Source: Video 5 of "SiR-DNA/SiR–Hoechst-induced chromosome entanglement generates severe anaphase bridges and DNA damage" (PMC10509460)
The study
The authors use spinning-disk confocal live imaging of human cell lines to test whether SiR-DNA (SiR-Hoechst), a far-red fluorescent DNA dye widely used on living cells, affects mitosis.

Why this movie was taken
It belongs to the part on the mitotic spindle and chromosomes in cells with and without the dye. The cells are RPE-1 (immortalised, non-cancer human cells) stably expressing H2B-GFP, which labels chromatin, and RFP-α-tubulin, which labels microtubules. Two panels, each following a different cell: left, CTRL, untreated; right, SiR-DNA, incubated with 100 nM dye for 2 h before imaging. The display has a white background; DNA appears blue and tubulin pink to red (colour assignment inferred from the matching figure, where DNA is blue and tubulin magenta). The text gives a 2-min interval for this experiment, and the printed clock runs from 0 to 60 min over 31 frames. Images are from a 63x objective; no scale bar is visible in the frames supplied.

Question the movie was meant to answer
How do the chromosomes and the spindle behave during division in each cell, and does the dye-treated cell differ from the untreated one?

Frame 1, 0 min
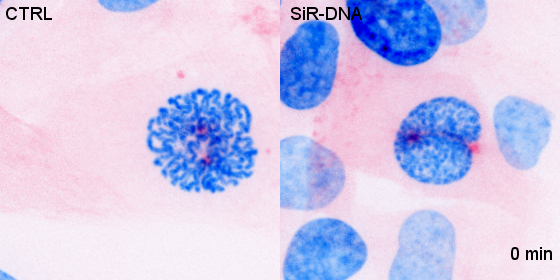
Both cells are preparing to divide, packing replicated DNA into chromosomes while their two centrosomes, the future spindle poles, nucleate more microtubules. Normally the nuclear envelope then breaks down, microtubules capture kinetochores, and the chromosomes align midway between the poles. The spindle checkpoint holds back anaphase until every kinetochore is attached, after which sister chromatids separate and the cell cleaves. SiR-DNA binds the DNA minor groove, so it could plausibly disturb compaction, attachment or sister separation, or trigger a damage response; the movie tests whether division shows this.

The untreated cell is in late prophase or at the very start of prometaphase: H2B-GFP resolves separate, thick chromosome threads, still held in a rounded nuclear outline. Its two RFP-tubulin foci lie close together over the nucleus, so the centrosomes have only partly separated in this view. The dye-treated cell seems earlier in prophase, with finer, granular chromatin, yet its tubulin foci already sit at opposite nuclear edges. A groove joins them, probably where microtubules indent a still-intact envelope. Its neighbours have smooth interphase nuclei.

Because the cells start at different stages, and centrosome separation before envelope breakdown varies naturally, these differences cannot yet be credited to the dye. Later timing should be counted from each cell's own envelope breakdown.

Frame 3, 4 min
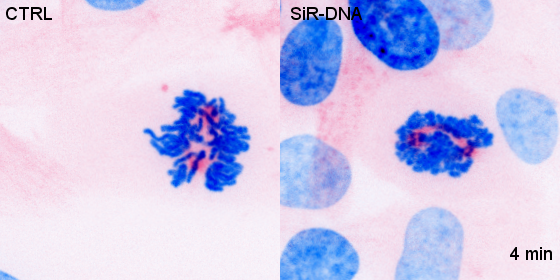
Both cells have broken down their nuclear envelopes and entered prometaphase, so spindle microtubules can now reach the chromosomes. The untreated cell lost its rounded nuclear outline by 2 min. The dye-treated cell kept its outline and groove at 2 min and lost them by 4 min, so it runs roughly one frame behind, in line with its earlier starting stage.

In the untreated cell, the tubulin foci strengthen and move farther apart: it is finishing pole separation after breakdown, probably by kinesin-5 sliding antiparallel microtubules. Its chromosomes shorten and fan their arms outward around the spindle, consistent with microtubules and chromokinesins pushing arms away while kinetochores are captured.

The treated cell's poles, already opposite, draw slightly closer as tubulin fibres span the former nucleus and its chromatin gathers into compact, knobbly chromosomes around them. Compaction and bipolar spindle assembly therefore proceed with the dye present. Some chromosomes lie near the poles in the untreated cell, and neither cell has formed a metaphase plate.

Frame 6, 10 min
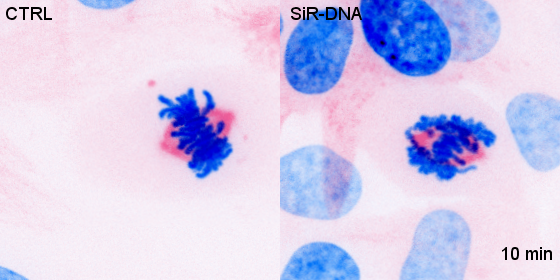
The untreated cell is congressing its chromosomes into a metaphase plate, while the dye-treated cell is still in prometaphase. In the untreated cell, the poles move outside the chromosome mass by 6 min and then hold a fairly steady separation, while the spindle axis turns by roughly half a right angle, possibly pulled by cortical dynein. Chromosomes gather into a band across a tubulin-rich spindle, probably through kinetochore-microtubule attachments and plus-end-directed motors such as CENP-E. Alignment is incomplete: one chromosome or arm lies on the spindle to one side of the band, and long arms project from its edges.

The treated cell keeps a bipolar spindle that gains tubulin and lengthens slightly, but many chromosomes still ring it, some beyond the poles, while others collect centrally. Allowing for its one-frame later envelope breakdown, it still looks less aligned than the untreated cell did at 8 min. A tilted spindle or normal cell-to-cell variation could explain this, so it is not yet evidence of a dye effect.

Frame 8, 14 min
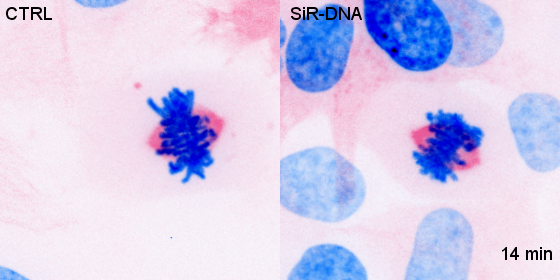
The dye-treated cell is now rapidly congressing its chromosomes and has nearly caught up with the untreated cell, which weakens the earlier hint of a dye-related alignment problem. The chromosomes that ringed its spindle leave the polar regions by stages: one pole is partly cleared at 12 min, and by 14 min both tubulin-rich poles stand outside a broad central band. Pole-proximal chromosomes have probably been carried inward by CENP-E and then held by attachments to both poles. Alignment is unfinished, with some chromosomes still off the band toward one pole.

The untreated cell advances less. Its bipolar spindle keeps a similar length while the chromosome band swings to lie more squarely across it. One or more chromosomes or arms remain displaced toward the same pole as before, and long arms splay beyond the spindle edges.

Neither cell separates its sister chromatids, as expected if the checkpoint is still active, though the checkpoint itself is not labelled here.

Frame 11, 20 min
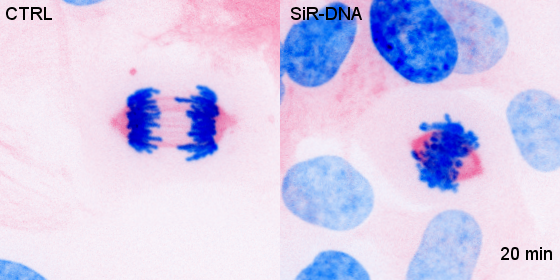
The untreated cell has satisfied the checkpoint and entered anaphase, while the dye-treated cell is still working to align its chromosomes. In the untreated cell, the chromosome displaced toward one pole at 16 min is drawn back close to the plate by 18 min, as the spindle axis levels. By 20 min its sister chromatids form two well-separated sets. APC/C has presumably triggered securin destruction, freeing separase to cut cohesin. The sets lie close to the poles (anaphase A), while the poles have moved about half as far apart again (anaphase B). Arms trail behind the led kinetochore regions, and tubulin fibres span a gap free of visible lagging chromatin.

The treated cell keeps a bipolar spindle of similar length, but its plate stays loose and chromosomes still crowd toward one pole at 20 min. The checkpoint is probably still active. Counted from its later envelope breakdown, it matches the untreated cell at 18 min, so it is not yet overdue, only less orderly; spindle tilt could contribute.

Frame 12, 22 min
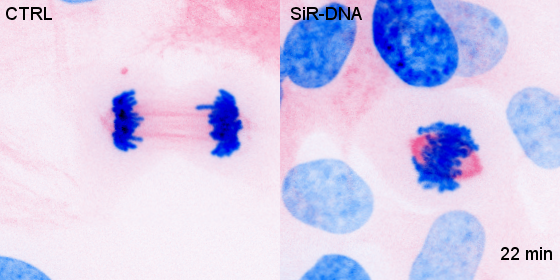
The untreated cell is now well into anaphase, drawing its chromosomes to the poles while also pushing the poles apart. The distance between its sister sets grows by about two-thirds in 2 min, but the poles separate by only about 15%, so pole separation (anaphase B) and the chromosomes' approach to their poles (anaphase A) contribute roughly equally. Polar tubulin fades while the interzonal fibres gather into a few bundles, consistent with PRC1 crosslinking and kinesin-driven sliding as kinetochore fibres shorten. Most trailing arms draw in and each set becomes more compact; one long arm still lags, attached to its set and not bridging the gap. The cell outline dips at the equator, probably the first furrow ingression, set by RhoA signalling from the midzone.

The treated cell keeps its spindle length, but its chromatin looks more ordered, with fine threads now running along the spindle axis. This could be late alignment or the first sister separation; no clear gap is visible. Counted from envelope breakdown, it is now slightly behind the untreated cell, by about one frame at most, too little to credit to the dye.

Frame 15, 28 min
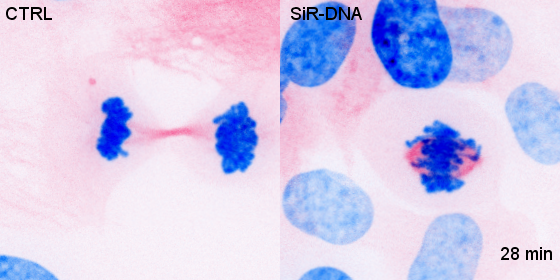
The untreated cell is in telophase and completing cleavage, while the dye-treated cell still has not separated its sister chromatids into two sets. In the untreated cell, the furrow ingresses mostly between 22 and 24 min, as an actomyosin ring presumably gathers the separate interzonal bundles into one dense tubulin bundle, the likely midbody precursor. The sister sets move apart until about 26 min and then nearly stop, so anaphase B is ending. Their H2B-GFP becomes paler as they broaden, especially in one set, suggesting early decondensation; the lagging arm shortens and no chromatin crosses the furrow.

The treated cell's spindle turns but keeps its length, with both poles still focused, and its central plate still has threads reaching toward both poles. With no gap after 6 min, first sister separation at 22 min now looks unlikely; misaligned chromosomes holding the checkpoint active fit better, though entangled sisters remain possible. About 24 min after envelope breakdown, it is at least three frames behind the untreated cell, a real lag between these two cells, but still within plausible natural variation.

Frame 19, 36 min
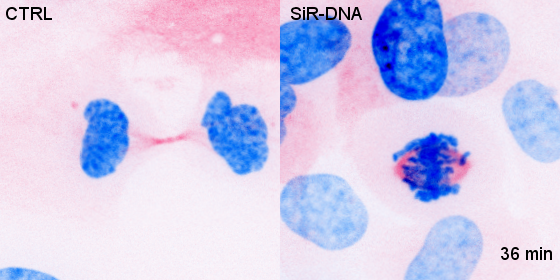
The untreated cell is rebuilding two interphase nuclei, while the dye-treated cell remains stuck before anaphase. In the untreated cell, the daughter chromosome sets steadily swell, pale and smooth between 30 and 36 min, and the lagging arm merges into its nucleus. This fits chromatin decondensation and import through newly sealed envelopes, though no envelope marker is present. One daughter nucleus keeps a lobe, already present as a protrusion at 30 min. The tubulin bridge between the daughters thins but persists, so abscission has not occurred.

The treated cell holds a bipolar spindle of almost constant length, but chromosomes or arms keep changing position between plate and poles, with no net improvement in alignment. Unstable or incorrect attachments probably keep the checkpoint active. It has now spent about 32 min since envelope breakdown without anaphase, against about 18 min in the untreated cell. That makes ordinary variation a weaker explanation, but one cell cannot separate a dye effect from light damage or a spontaneous attachment error.

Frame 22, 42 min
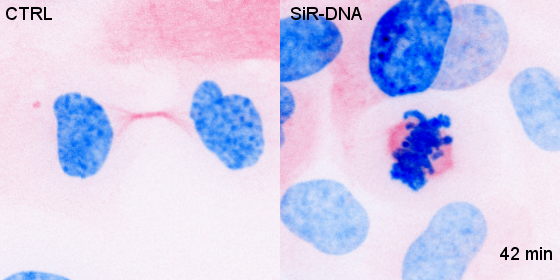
The dye-treated cell improves its chromosome alignment but still does not enter anaphase, now about 38 min after envelope breakdown. At 38 and 40 min, chromosomes or arms still reach toward both poles. By 42 min most have drawn into a denser, oblique band, although a few small chromatin pieces remain off it. Some attachments are probably being corrected, and any remaining faulty ones could keep the checkpoint active. Meanwhile the spindle axis turns, and its tubulin becomes paler and its poles blunter, most clearly between 40 and 42 min. The spindle keeps its length as this happens, where strong tilting should have foreshortened it, so the microtubules are probably losing some of their focus at the poles; a small tilt could still add to this.

In the untreated cell, both daughter nuclei keep enlarging and their chromatin gains distinct small foci, consistent with interphase reorganisation. Tubulin fibres fan from a thin, persistent intercellular bridge toward each nucleus, so the daughters remain connected and abscission is still pending.

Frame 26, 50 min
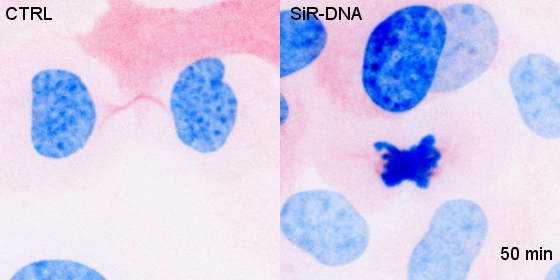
The dye-treated cell leaves metaphase and attempts anaphase and cleavage, but its sister chromatids do not part into two sets. At 44 min it has a broad chromosome band inside a barrel-shaped spindle with blunt poles. Between 44 and 50 min the band lengthens by about a third along the spindle axis and shrinks by about a third across it, ending pinched at the equator with arms splayed at its corners. Spindle tubulin fades and gathers into bundles running through the chromatin, while fine astral fibres extend outward. The round cell also draws in at the equator from 46 min, and by 48-50 min it has a clear waist whose deeper side meets the pinched chromatin: a cleavage furrow. Together these suggest APC/C activation and falling Cdk1 activity, about 42-44 min after envelope breakdown.

Kinetochores are probably pulling poleward while chromatids remain joined by entangled DNA or uncleaved cohesin. The spindle hardly lengthens, so anaphase B is weak or absent. Cohesion fatigue in a cell still held in mitosis would not be expected to produce a furrow, so it now fits poorly.

The untreated daughters stay in interphase; their intercellular bridge thins and bends but persists.

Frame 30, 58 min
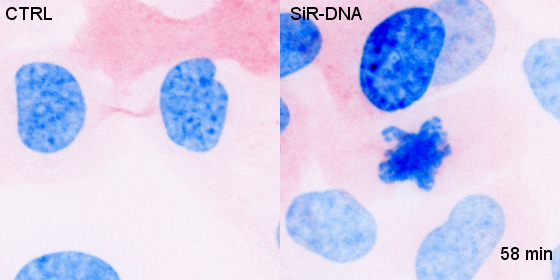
The dye-treated cell is leaving mitosis without dividing its chromosomes. Its single chromatin mass swells by about 40% in area between 50 and 58 min and pales, first in the splayed arms at 52-54 min and then across the whole mass by 58 min, where arm ends look like soft, rounded lobes. This fits decondensation as Cdk1 activity falls and phosphatases act on chromosomes. It starts about 6-8 min after the stretching at 46-48 min, similar to the delay between anaphase onset and decondensation in the untreated cell.

The furrow stalls around undivided DNA. It deepens little after 52 min and holds the chromatin at a narrow waist until 56 min, most clearly as a notch on one side; by 58 min the chromatin waist has widened again by about a third. Spindle tubulin fades by about half, leaving a few bundles threaded through the chromatin and fine fibres fanning from both ends. They never gather into the single dense bundle that the untreated furrow made. One nucleus with doubled DNA is therefore probable, but neither a new envelope nor final cleavage failure is shown. A furrow and a two-ended array favour failed sister resolution in anaphase over slippage past an active checkpoint.

The untreated daughters remain in interphase; their bridge bends but persists.

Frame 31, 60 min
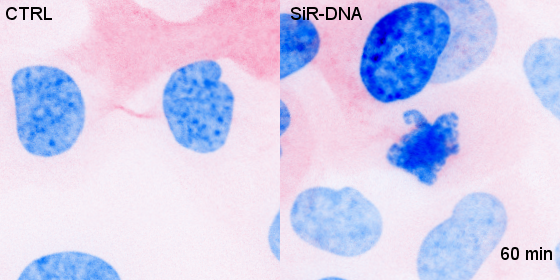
The dye-treated cell continues its exit from mitosis as one undivided chromatin mass, about 56 min after envelope breakdown. Neighbouring arms begin to merge, filling notches between lobes and evening one side of the mass, while one arm still curls outward and the core stays dense. Chromosomes are probably coalescing as they decondense, but no smooth nuclear outline has formed, so a single nucleus with doubled DNA remains a prediction. The bipolar spindle is gone, yet a few crossing tubulin bundles still thread the chromatin and fine fibres fan out at both ends, remnants of the failed anaphase array. The furrow notch is no longer distinct, so the furrow is probably relaxing.

The untreated daughters remain in interphase, and their bridge persists as a short, bent tubulin strand, so abscission is not shown.

Overall, the treated cell compacts chromosomes, builds a bipolar spindle and starts a furrow, but fails at sister separation. Hoechst dyes are reported to interfere with topoisomerase II [PMC3187808], so a minor-groove dye could keep sisters entangled, or it could worsen light-induced DNA damage; this one-cell comparison can establish neither, nor exclude a spontaneous failure.

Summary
In mitosis, a bipolar microtubule spindle aligns the chromosomes. The checkpoint normally delays anaphase until kinetochores are attached; separase then cuts cohesin and the sisters move apart. The untreated cell broke down its nuclear envelope by 2 min, gathered a plate by 10–18 min, and had two separated H2B-GFP sets at 20 min. Its sister sets moved apart until about 26 min, through both chromosome-to-pole movement and pole separation, while a furrow compressed the interzonal tubulin into a bridge. Both nuclei swelled from 30 min and looked interphase-like by 42 min, with the bridge still present at 60 min.

The SiR-DNA cell broke down its envelope by 4 min and built a bipolar spindle, with most chromosomes central by 14 min. Chromosomes or arms kept reaching toward the poles until about 40 min, then drew closer at 42 min as the spindle poles blunted. At 46–50 min the chromatin stretched along the spindle without parting, the spindle hardly lengthened, and a furrow ingressed around the undivided mass. The furrow stalled until about 56 min, then the chromatin waist widened. The mass paled and swelled by 58–60 min, with tubulin bundles still threaded through it, so the cell probably left mitosis with doubled DNA.

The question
The movie answers partly. It clearly shows that these two cells differ: the untreated cell separated its sisters about 18 min after envelope breakdown (20 min frame) and cleaved (28 min), whereas the treated cell still had one chromatin mass about 56 min after breakdown (60 min). Early steps are similar, since both compact chromosomes and form bipolar spindles (14 min). The treated cell fails later, with persistent misalignment (28 min), stretching without separation or spindle elongation (46–50 min), a stalled furrow (52–56 min) and apparent exit (58–60 min). The study's companion movies of RPE-1 and U2OS cells also show dye-treated chromatin stretching and staying joined while untreated or H2B-only cells separate, which supports a link to the dye. The U2OS cell stretched its chromatin at nearly the same time as its control, so the long delay here is less consistent than the failed separation. Whether SiR-DNA caused this cell's failure is not settled by this movie alone: there is one cell per condition, and light damage or spontaneous failure remains possible. Final cleavage failure is not shown either.

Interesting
First, the treated cell seems to leave mitosis about 42–44 min after envelope breakdown. Mitotic arrest before slippage usually lasts many hours in drug-treated human cells [PMC3006339], and this cell formed a furrow, so anaphase with unresolved sisters seems likelier; my confidence is moderate to high. Human cells with reduced topoisomerase IIα on their chromosomes show a similar brief pull, collapse and decondensation [PMC11830093]. A cyclin B1 reporter with Mad2 and a separase sensor could distinguish slippage from anaphase, and PICH imaging could test for entanglement. Earlier RPE-1 work with up to 1 µM of the dye found little change in mitotic duration [PMC5962532], so sister separation itself should be scored.

Second, the treated cell's chromosomes carry knobbly, curled arms at 42 min, and one arm still curls at 60 min. The dye might alter arm compaction or condensin loading, but prolonged arrest could also produce this; confidence is low. Chromosome spreads and condensin imaging, against untreated cells arrested equally long, would test it.

Third, one untreated daughter nucleus keeps a lobe from about 30 to 60 min. Uneven envelope assembly around protruding chromatin could explain it, possibly with an unequal chromosome share; the lobe is clear, its cause uncertain. Lamin and nuclear-pore markers, with centromere counts in both daughters, could decide.

